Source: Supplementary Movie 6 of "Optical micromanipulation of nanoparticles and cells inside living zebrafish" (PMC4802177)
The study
The authors use optical tweezers, a focused 1,064 nm infrared laser that exerts force on small objects, inside living, tricaine-anaesthetised zebrafish larvae. They test what the laser can do to injected particles, bacteria and the fish's own cells.

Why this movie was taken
It is part of the tests on the fish's own cells, without injected particles. The trap is activated in the middle of the caudal vein, in flowing blood, at a laser setting of about 2 W (roughly 250 mW in the sample). The target cell type is the erythrocyte, which has a nucleus in zebrafish. It is a single greyscale panel of transmitted light (about 700 to 900 nm, x60 water objective), with no fluorescent marker; the trapping laser itself is not marked in the frames shown. The fish line and exact age are not stated for this movie. Playback is 4 times real time; the view is rotated 90 degrees relative to the paper's figure. No clock or scale bar is seen in the frames supplied.

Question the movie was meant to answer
How does an erythrocyte in the bloodstream respond, in position and shape, to an optical trap in the vein?

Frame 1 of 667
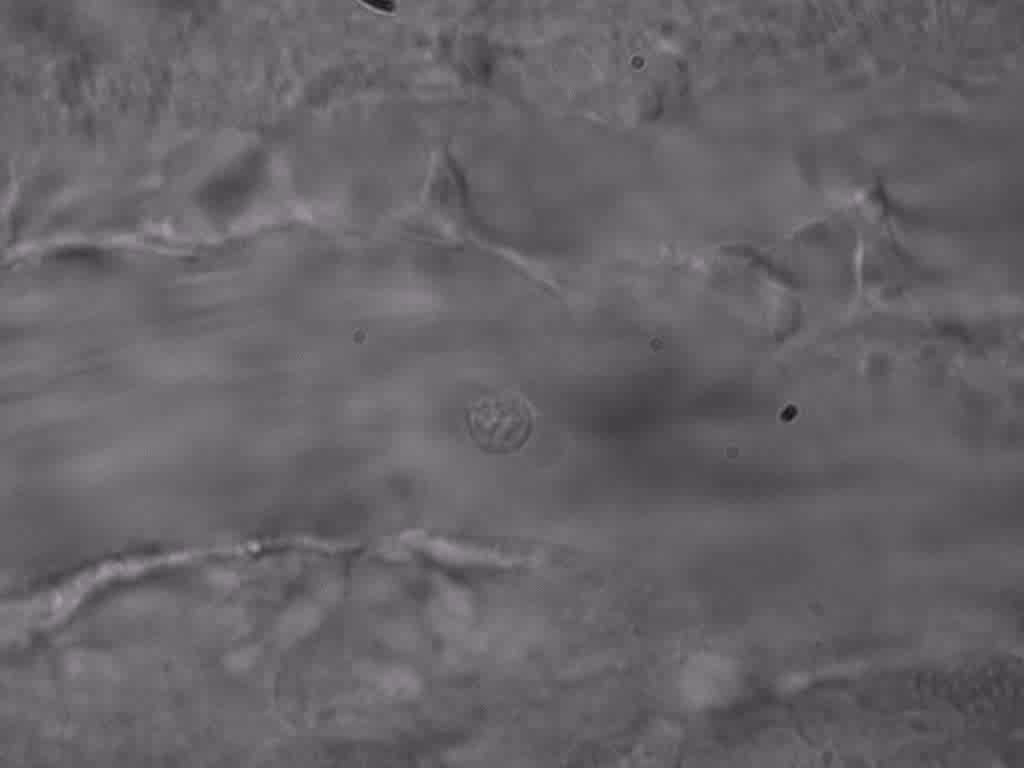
The caudal vein returns blood from the tail toward the heart, and here its lumen crosses the field between two thin, refractile walls, presumably endothelium, with tail tissue on either side. Blood is flowing: the erythrocytes are smeared into streaks parallel to the vessel because they travel far during a single exposure. One frame cannot give the flow direction.

Zebrafish erythrocytes are nucleated, flattened ellipsoids, flexible enough to bend in flow. Normally drag from the plasma carries them along while collisions with neighbours jostle them. An optical trap pulls material of higher refractive index, such as haemoglobin-rich cytoplasm, toward the laser focus. The experiment therefore sets trapping force against drag and collisions, and asks whether a cell is held and whether its membrane and cytoskeleton yield.

In mid-lumen, one round cell with a granular interior and a crisp outline stands out from the streaks, so it is nearly stationary while the blood moves past. It could be an erythrocyte already held by the trap, seen face-on. Its texture would also fit a leukocyte, or a cell resting on the vessel wall above or below the lumen centre. Its outline shows no obvious stretching. Later frames must show whether it stays, deforms or is released.

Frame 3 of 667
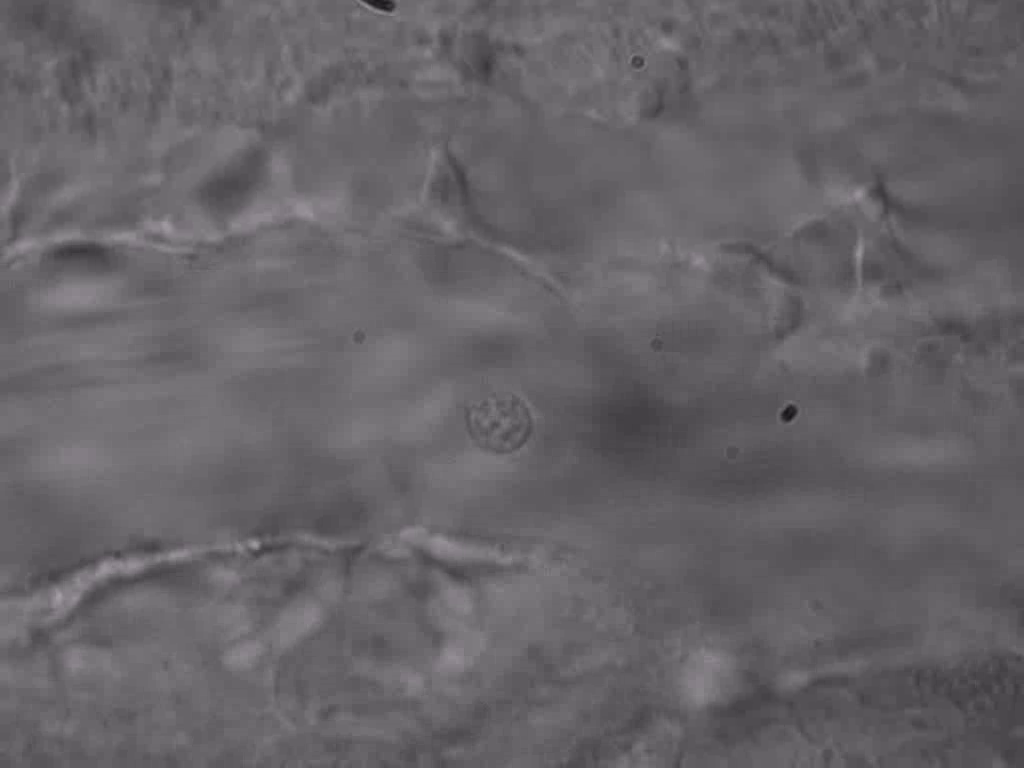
Blood keeps flowing through the caudal vein, and no erythrocyte visibly stops or stretches. The passing cells are still smeared along the lumen, and their streak pattern has been replaced within two frames, so drag still carries them too fast to resolve.

The round body in mid-lumen keeps its position, its circular outline and most of its coarse internal pattern, while the blood around it is completely renewed. If it is a cell, something must hold it against the plasma, either the trap or attachment to the wall above or below. The persistence of the granules means the body is not visibly turning over in the flow, as a cell tumbling freely would.

Two frames cannot show how it came to be held. A cell slowing as it arrives there, or leaving when the trap is released, would be direct evidence of trapping. So would a difference in how the body and the vessel wall respond to the heartbeat.

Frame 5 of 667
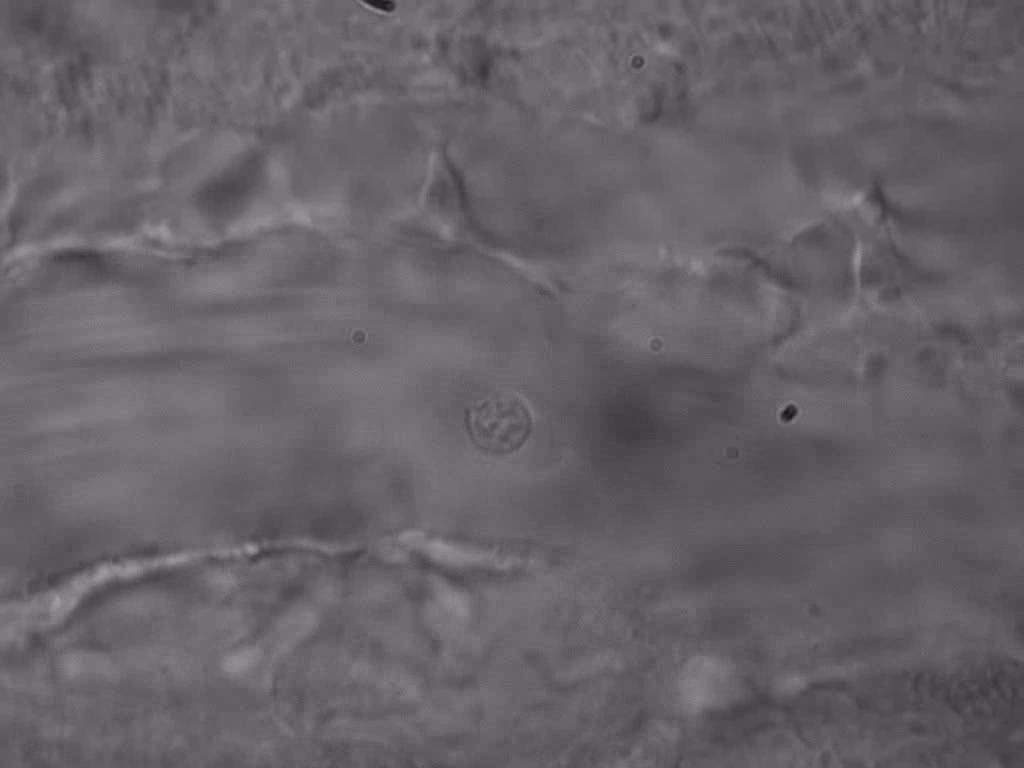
Erythrocytes are still being swept along the caudal vein, with no sign that one has slowed, been captured or stretched. The streaks left by passing cells have again been replaced. They now look longer and finer on one side of the lumen, which could mean faster flow, but different cells or cells at another depth would look the same.

The round body stays in place and its coarse granules are again largely unchanged, so it is being held without obvious rotation. A very faint curved edge beside it, on one side only, may be a thin, pale part of the same cell, although passing blood could draw such a line for a single frame. A compliant trap might be expected to let a cell jiggle as drag and collisions vary. Stillness alone therefore cannot separate a stiff trap from attachment to the wall. The diffuse dark patch beside it also stays put, so it is not a passing blood cell.

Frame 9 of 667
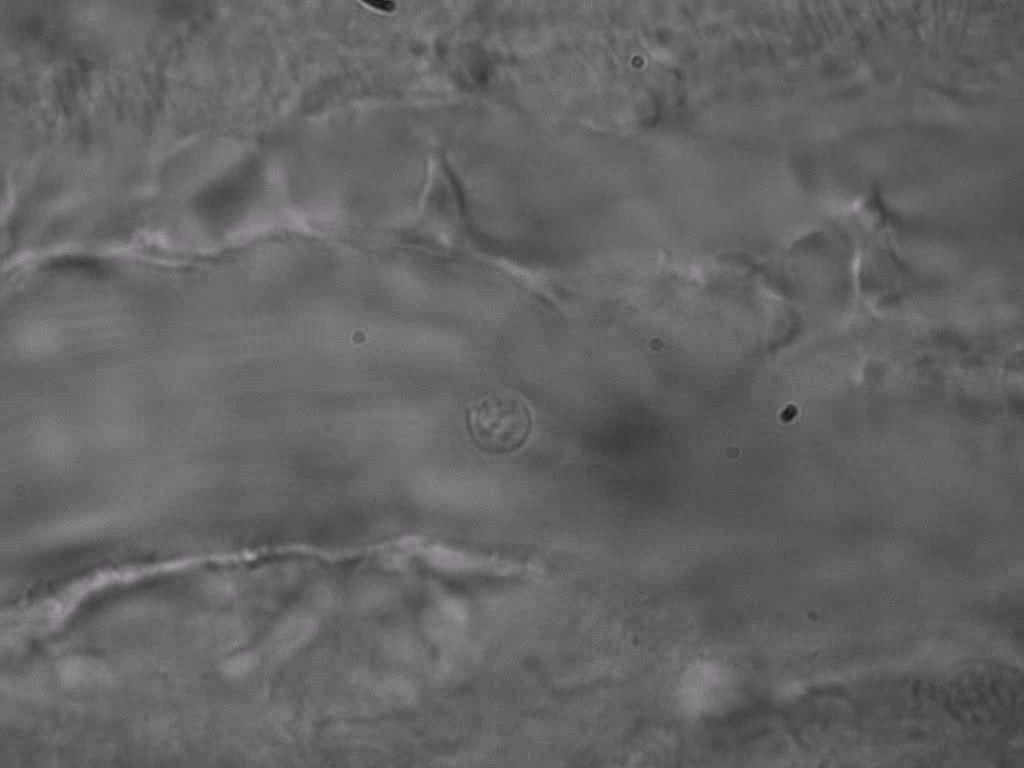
The vessel walls are moving with the heartbeat while the round body in mid-lumen stays still. Both walls of the caudal vein shift sideways by about a tenth of the body's diameter in this interval, but the body moves by less than a hundredth of it. A cell stuck to endlothelium would be expected to ride with the wall, so this mismatch favours something outside the tissue, such as the optical trap. One partial pulse is not yet proof.

Erythrocytes still pass, and none is seen to stop or stretch. Late in this interval the long, fine streaks on one side of the lumen partly give way to shorter, broader patches. Cells may therefore be travelling less far per exposure, as would happen in a slower phase of the pulsatile flow. Out-of-focus cells at another depth would look similar.

The dark patch beside the body is less constant than before: it spreads and then partly re-forms in much the same place, so passing blood may contribute to it. That wavering does not amount to a cell being captured.

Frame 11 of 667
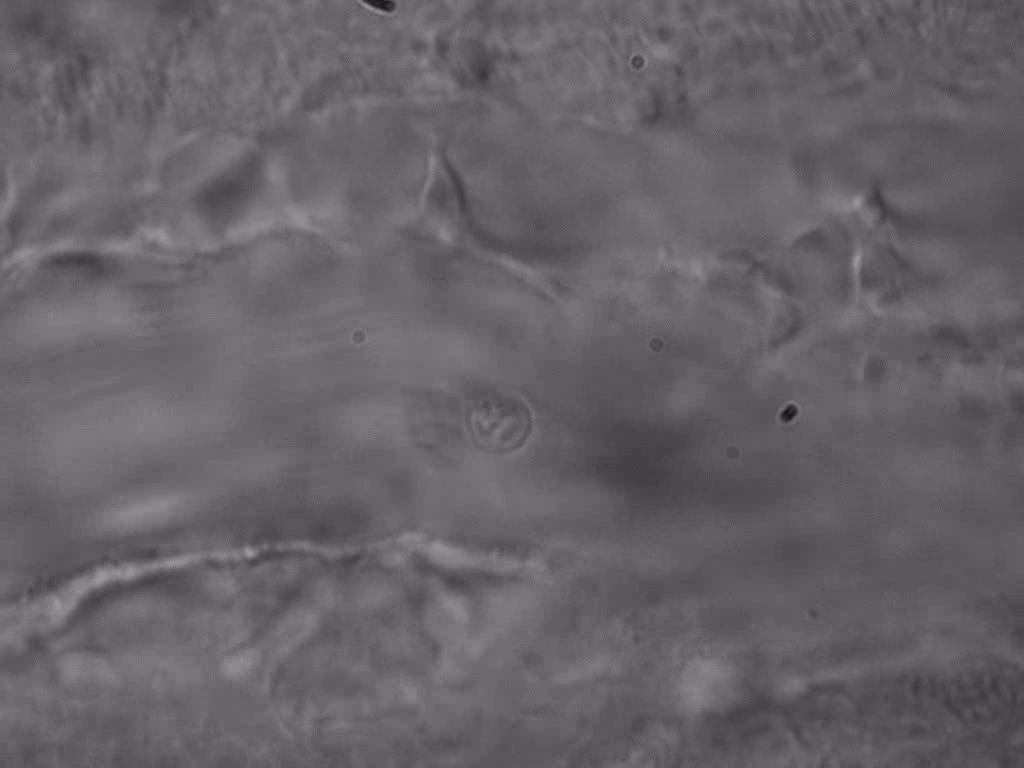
An erythrocyte may now have slowed beside the round body, the first hint in this movie of a passing cell losing speed near the presumed trap. A faint, cell-sized patch with partly defined edges lies against one side of the round body, where only smooth flow streaks lay before. For its edges to register, the cell must have moved little during the exposure.

The trap could be drawing it in, but the blood itself may also be slower: streaks elsewhere in the lumen are again short and broad, as in a low-velocity phase of the heartbeat cycle. A cell bumping into an attached body, or simply crossing the focal plane, would look similar. The patch is too indistinct to judge stretching, and one appearance does not show capture.

The round body keeps its place and outline with the patch against it, so any contact was too weak to shift it, or it is not a free cell. Whether the patch stays once flow quickens is the useful test.

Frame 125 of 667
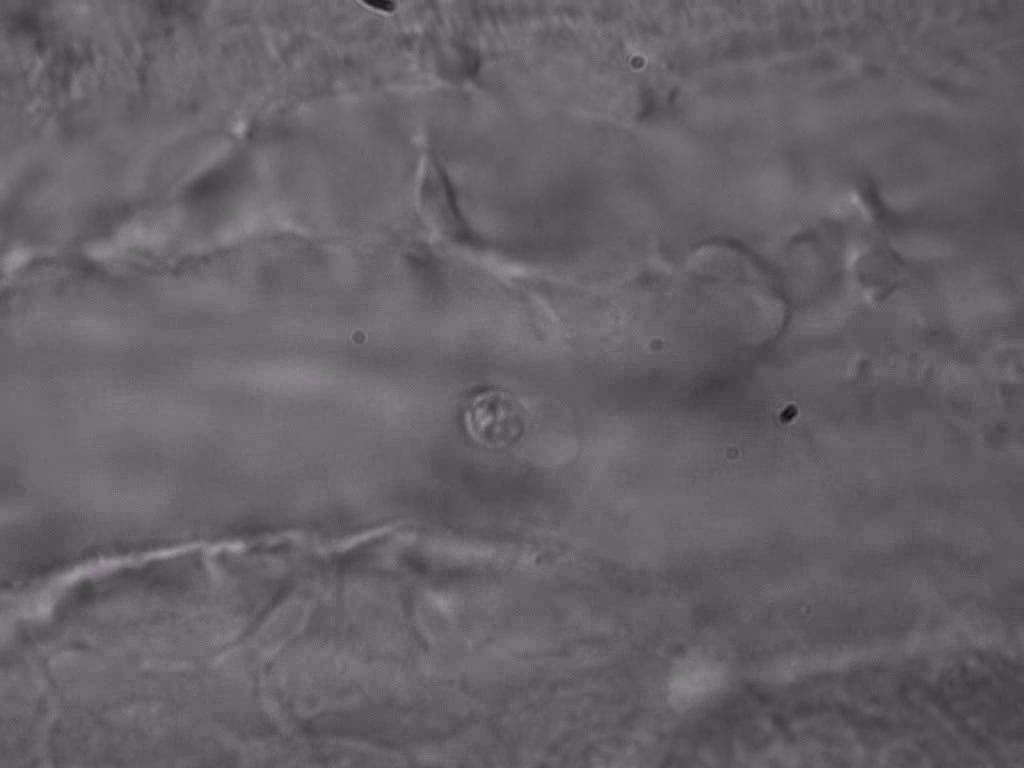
A passing erythrocyte has collided with the held body and been swept on. By about frame 13 it is folded as a crescent against the upstream face, then it slides round one side and leaves downstream by about frame 31. This gives the flow direction and shows that drag easily carries a free cell past an obstacle that barely moves.

The round, granular body is therefore a real obstacle, most likely a cell. Through many heartbeats the vessel walls shift by about 15% of its diameter on each pulse, whereas the body moves by less than 1%. It does not share the tissue's motion, which argues strongly against attachment to endothelium and fits a hold by the optical trap. Its granules keep nearly the same arrangement.

A pale, thin-edged lobe has become clear on its downstream side. It reached about two-thirds of the granular body's diameter beyond its edge around frames 23 to 57, and close to one diameter by frame 125, also becoming wider. The simplest reading is one cell held by its dense part, with soft cytoplasm drawn out or swelling downstream. If it is an erythrocyte, the dense part could be its nucleus. A changing focus or tilt may exaggerate the growth.

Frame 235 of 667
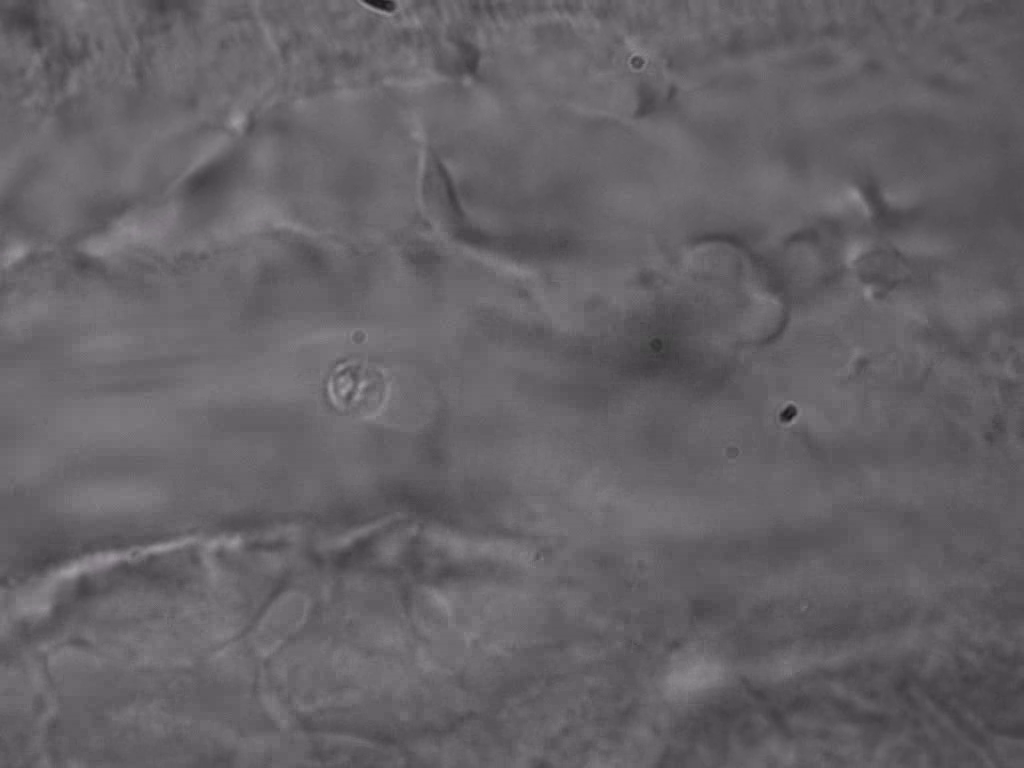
The granular cell is being carried upstream through the caudal vein. It has moved about 2.3 of its own diameters along the lumen against the direction in which the erythrocytes stream past, while the vessel wall has hardly shifted. Flow cannot push a cell this way, so rolling on endothelium is ruled out as the cause. A trap being steered along the vessel explains it best. Crawling upstream is known for some leukocytes, but this cell is not seen to follow the wall's pulse and shows no leading edge.

The granules keep nearly the same pattern throughout, so the cell is translated without turning over. The pale lobe travels with it and trails on the downstream side, where drag would pull the softest part. It now extends a little more than one diameter beyond the granular body and is broader than before. Its outline runs onto the granular body's edge, which favours one cell with a displaced dense part over two cells stuck together.

If this is the targeted erythrocyte, the trap moves it mainly by its dense end, and the rest of the cell yields. Swelling of the cytoplasm, or a change of tilt or focus, could add to the lobe's size.

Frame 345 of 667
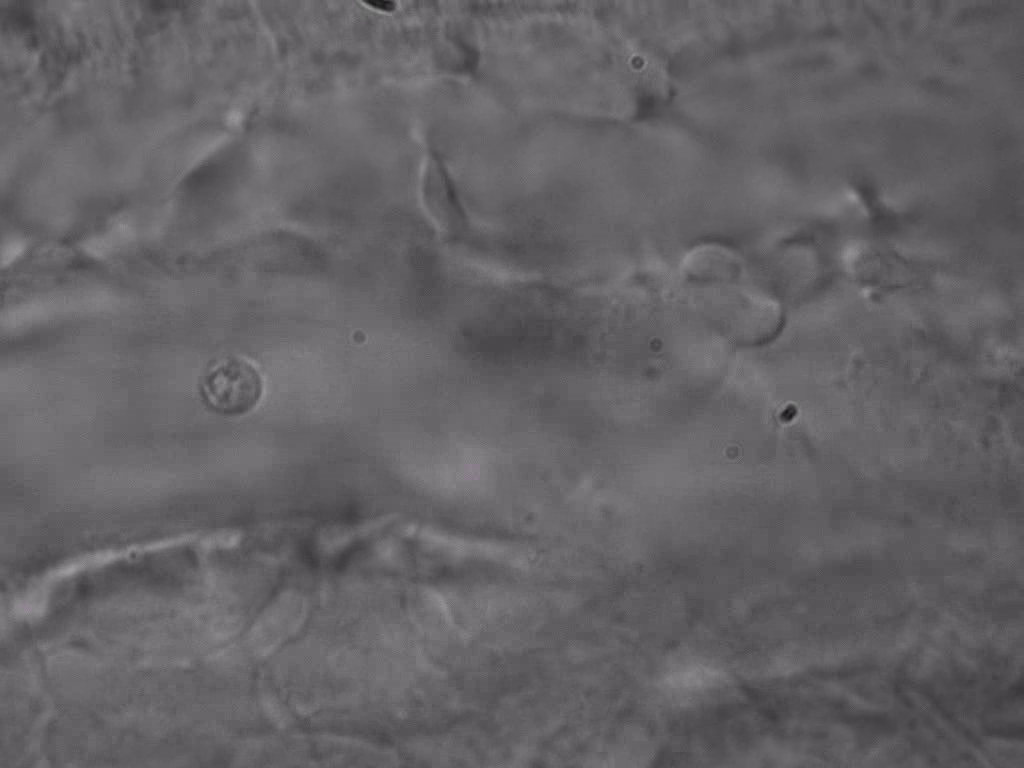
The granular cell keeps being moved upstream along the caudal vein, another two diameters, while the vessel wall has barely moved and erythrocytes stream the other way. It advances in small, fairly even steps through a whole flow cycle. Such steady progress against drag fits a trap displaced smoothly along the vessel. Rolling would need flow in the other direction, and the granules also keep their arrangement, so the cell is not turning over.

The pale lobe is still attached on the downstream side, although its edge fades to near invisibility at the end of the interval. It stays slightly more than one diameter long, with no further clear lengthening. Drag and the cell's resistance may therefore have come close to balance, though the fading edge limits the measurement.

A blurred dark patch near the wall has shifted upstream too, and another beside the opposite wall has done the same. A blood cell would not travel upstream unaided, so these are more probably shadows of out-of-focus structures than a second slow cell.

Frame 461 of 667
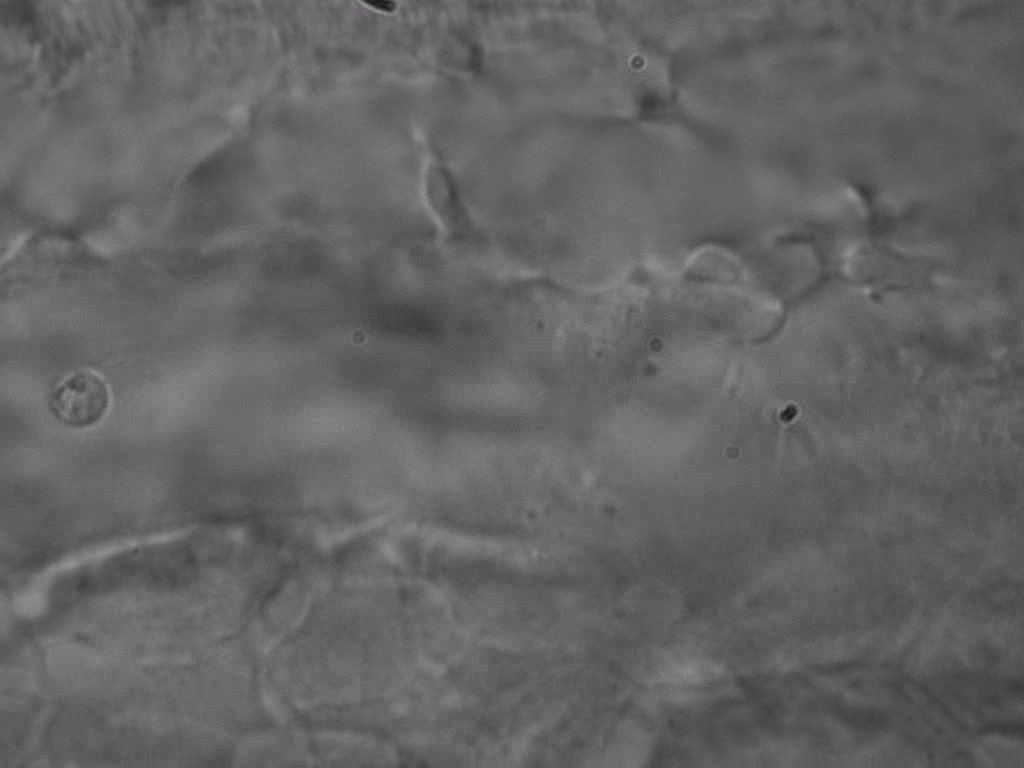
The granular cell has been brought about two and a half diameters further upstream and has now stopped, while the vessel wall has hardly moved. From about frame 453 it holds its position although erythrocytes still stream past. A cell released into this flow would be swept away downstream, so the pause means that it is still held, probably with the trap now stationary.

Its outline remains round and its granules keep the same pattern through the interval. This argues against rolling, and no leading edge suggests that it is crawling. The pale lobe remains on the downstream side, faint and broad, with little change in length. Whatever drew it out is neither tearing it off nor visibly letting it recoil.

The blurred dark patches near the two walls have drifted upstream again. Because they shift in the same direction and waver with the blood, they are better explained by out-of-focus structures than by a second slow cell.

The laser is unmarked, so its part in the hold remains an inference. It is, however, the explanation that best fits transport against the flow followed by arrest.

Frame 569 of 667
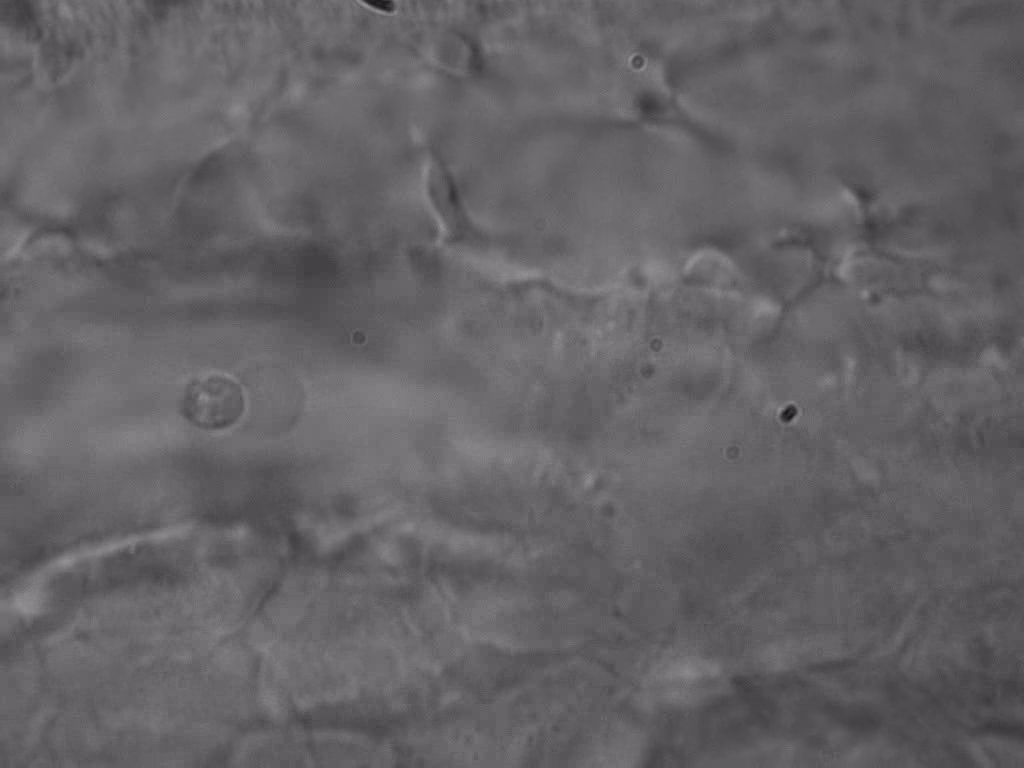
The granular cell has reversed. It stayed parked at its upstream position until about frame 495, then began moving downstream, and now lies about two and a quarter diameters back along its path while the vein wall has hardly moved. It can be followed without a break and its granules keep their pattern, so it is the same cell.

The cell moves far more slowly than the erythrocytes streaming past it. It has therefore not been let go, because a freed cell would leave within a few frames. A trap steered back along the vessel accounts for both the upstream journey and this controlled return. Flow alone can explain only the direction of the second.

The pale lobe is again distinct and now leads, still on the downstream side. Because it kept this side when the cell's own travel reversed, blood drag sets its direction, and the dense part is the point of hold. The lobe is smooth, nearly round and somewhat wider than the granular body. It has not lengthened further and may have shortened slightly as the cell began to move with the current.

